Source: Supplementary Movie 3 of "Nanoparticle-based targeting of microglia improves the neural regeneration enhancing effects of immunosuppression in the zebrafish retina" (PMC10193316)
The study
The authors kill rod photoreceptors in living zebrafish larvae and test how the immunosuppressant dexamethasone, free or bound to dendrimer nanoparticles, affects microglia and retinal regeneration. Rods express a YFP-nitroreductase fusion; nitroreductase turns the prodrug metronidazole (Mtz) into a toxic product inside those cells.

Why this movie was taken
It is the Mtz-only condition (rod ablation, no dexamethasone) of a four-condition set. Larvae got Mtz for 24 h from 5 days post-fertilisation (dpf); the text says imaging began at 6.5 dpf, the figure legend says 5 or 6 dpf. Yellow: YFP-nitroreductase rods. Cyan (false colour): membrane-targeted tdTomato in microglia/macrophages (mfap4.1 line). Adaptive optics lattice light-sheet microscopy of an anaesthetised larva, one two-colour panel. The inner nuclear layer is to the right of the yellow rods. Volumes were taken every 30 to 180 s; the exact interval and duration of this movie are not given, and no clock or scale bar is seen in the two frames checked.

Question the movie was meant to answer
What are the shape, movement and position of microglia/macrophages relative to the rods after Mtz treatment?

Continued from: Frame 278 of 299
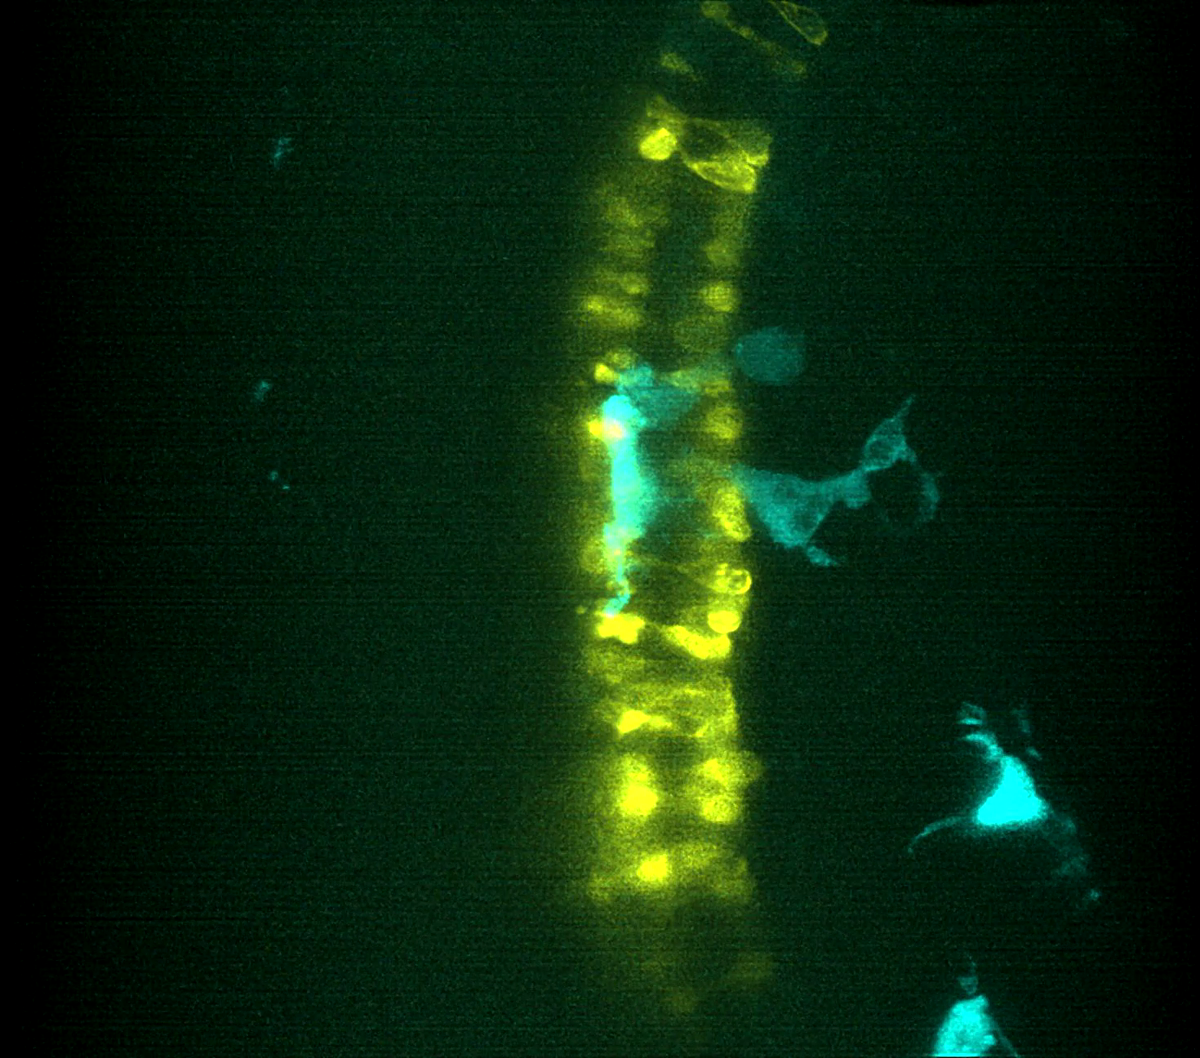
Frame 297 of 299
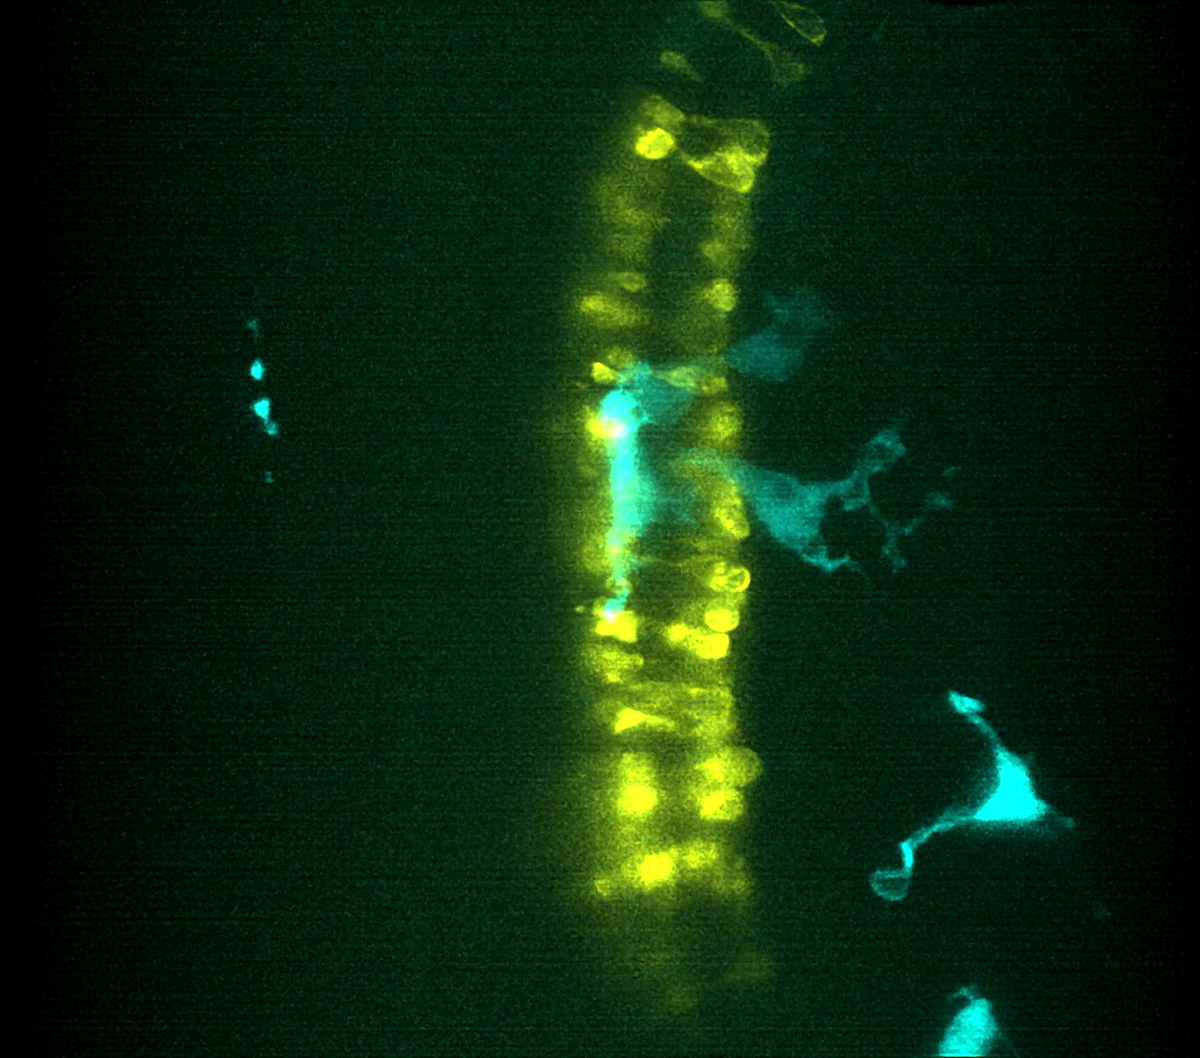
The macrophages are still redistributing protrusions from nearly fixed bodies, and the rods outlast this probing. The neighbour's loop does not close around its unlabelled space. It thins, breaks up and is replaced by separate branches, so a completed phagocytic cup is now unlikely. The same cell lengthens the foot near its body and shows a faint extension outward between rod somata, towards the resident phagocyte.

Deeper, the arbor-bearing macrophage loses its fan facing away from the rods, while its rod-directed process first stays short, then lengthens quickly over the last volumes to a looped tip. Actin and membrane are probably shifting between its arms, but it still does not reach the rods. The dim cell above changes from round to elongated, spreading a lobe inward.

The resident keeps its column and its foot on the large clump. The released somata keep their YFP; one elongated rod body looks shorter only at the end, which could be a depth shift. Whole-rod engulfment has not been shown in this plane, although nibbling or earlier clearance remains possible.

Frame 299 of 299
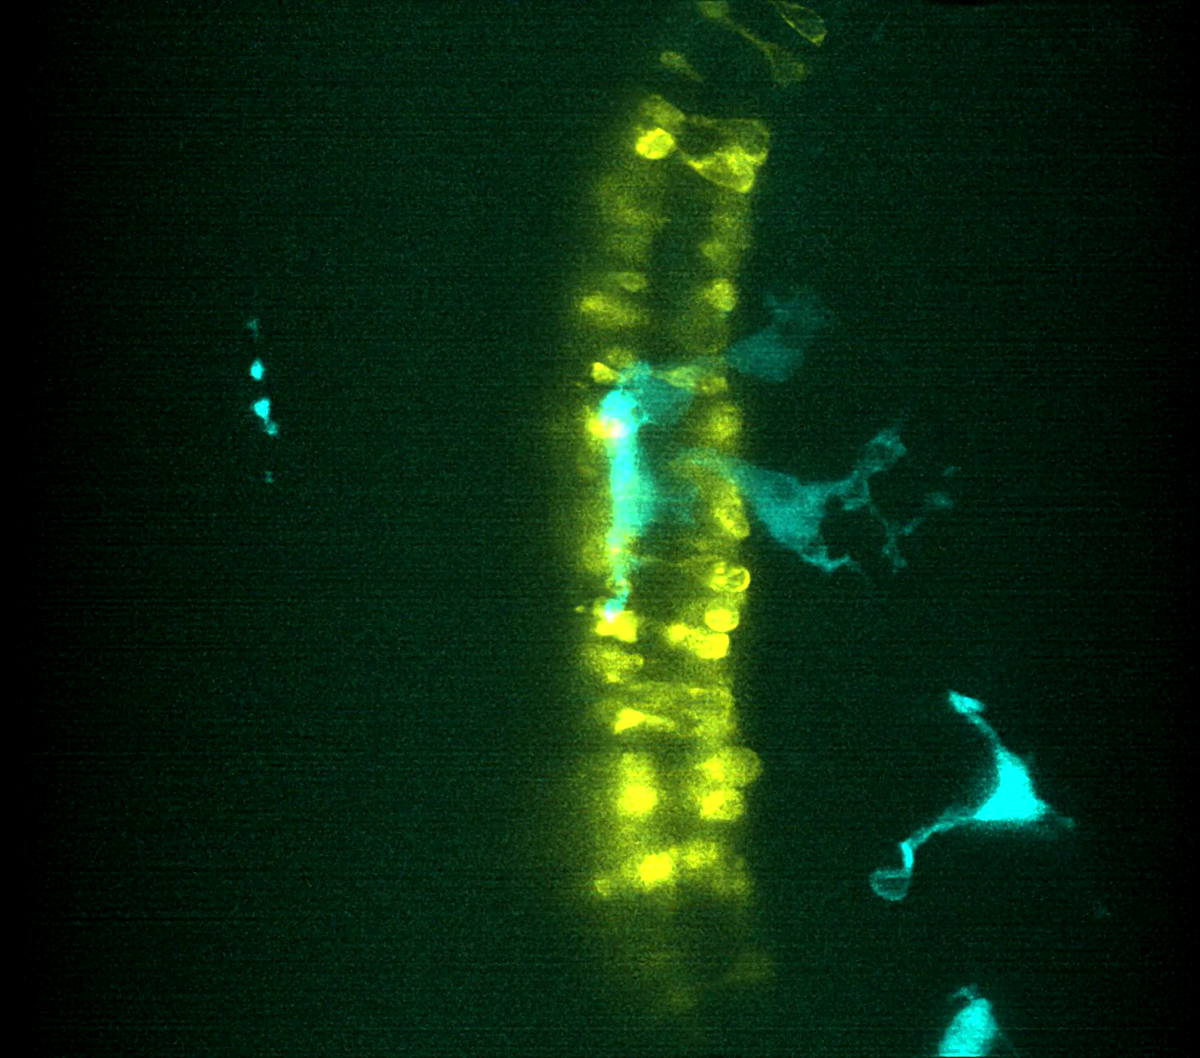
The phagocytes and rods show no visible change over these last frames. The resident keeps its column and its foot on the large clump, its neighbour keeps its separate inner branches, and the deeper macrophage keeps its looped tip short of the rods. Because processes this fine were rebuilt between earlier volumes, this is most likely one volume held to the end rather than a pause in actin-driven probing.

The movie therefore ends with the macrophages still in contact with Mtz-treated rods, and with some questions open. The shortened rod body and the deeper cell's new reach toward the rods each rest on very few volumes. The stalked rod remains continuous through its thin neck, but its outer clump never regained its early YFP. Across the movie, thick-bodied cells among the rods, brief entries and repeated release of somata fit an activated, searching response, but how far these cells clear the rods, or nibble their outer parts, cannot be judged from this plane.

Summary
Nitroreductase in the rods turns Mtz into a toxin, and injured rods are expected to draw in microglia and macrophages that probe and clear them. The movie has no clock; it holds 70 distinct images, each for four or five frames, so times are frame numbers. At frame 1 two thick-bodied phagocytes already lay among gapped rods, so their arrival was missed. Their protrusions reshaped strongly between volumes, probably through actin turnover. By frame 116 the resident cell was a dense band along the outer rods, and it kept that position to the end, while the dimmer upper cell still spanned the rod layer. Another macrophage reached the rods by frame 82, pushed among the somata, covered them around frame 125 and was off them by frame 138; a second brief raid came at frames 220–232. The covered somata kept their YFP. Two outer clumps touched by the resident lost half to two-thirds of their YFP by frame 155, while untouched ones kept most of theirs. The rods' profiles also shifted slowly, so nibbling is possible but unproven. Deeper macrophages changed from compact or vacuolated (frame 65) to branched (frame 116) without reaching the rods. No whole-rod engulfment was shown in this plane.

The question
Partly answered. After Mtz, macrophages differ by position. Among the rods they are thick-bodied, as ragged sheets (frames 1, 65) or a compact column along the outer rods (frames 177, 299). At the rods' inner edge a tapered cell keeps its body against the somata and sends branches into the inner retina (frames 65, 177, 299). Deeper cells are elongated, vacuolated or branched (frames 1, 65, 116). Movement is mainly fast protrusion from nearly fixed bodies, with a few brief entries (frames 82–138, 220–232). Without matched untreated larvae, a known interval or cell tracking through depth, the movie cannot show what Mtz changed, true speeds or clearance.

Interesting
1. Macrophages repeatedly cover rod somata, then leave with YFP intact (frames 125–138, 224–237), yet outer clumps beneath the resident fade (frames 1–155). They may be testing for "eat-me" signals and nibbling outer parts; in rd10 mice, microglia engulf living rods as stressed rods expose phosphatidylserine [PMC4568951]. I am fairly confident of the release, but not of its cause. The fading could be a depth shift, since another clump under the resident brightens (frames 215–253). Imaging a phosphatidylserine sensor in rods, with full volumes, would test this.

2. A deeper macrophage carries two or three round spaces without YFP (frames 35–65), which fade as it becomes branched (frame 116). One may be the nucleus and the others phagosomes whose YFP was quenched, or which hold other debris. Similar spaces occur in labelled cells away from the rods in the companion Movie 2, so they need not come from rods. Confidence is low. Nuclear and acid-resistant rod labels plus a lysosomal dye would distinguish these.

3. The inner-edge cell and the cell above it stay dimmer than the resident and deeper macrophages (frames 65–299). This could reflect different reporter expression, perhaps microglia versus infiltrating macrophages, or simply depth. The dimness is clear, but the identity is a guess. Lineage tracing with a microglia-specific marker would test it.

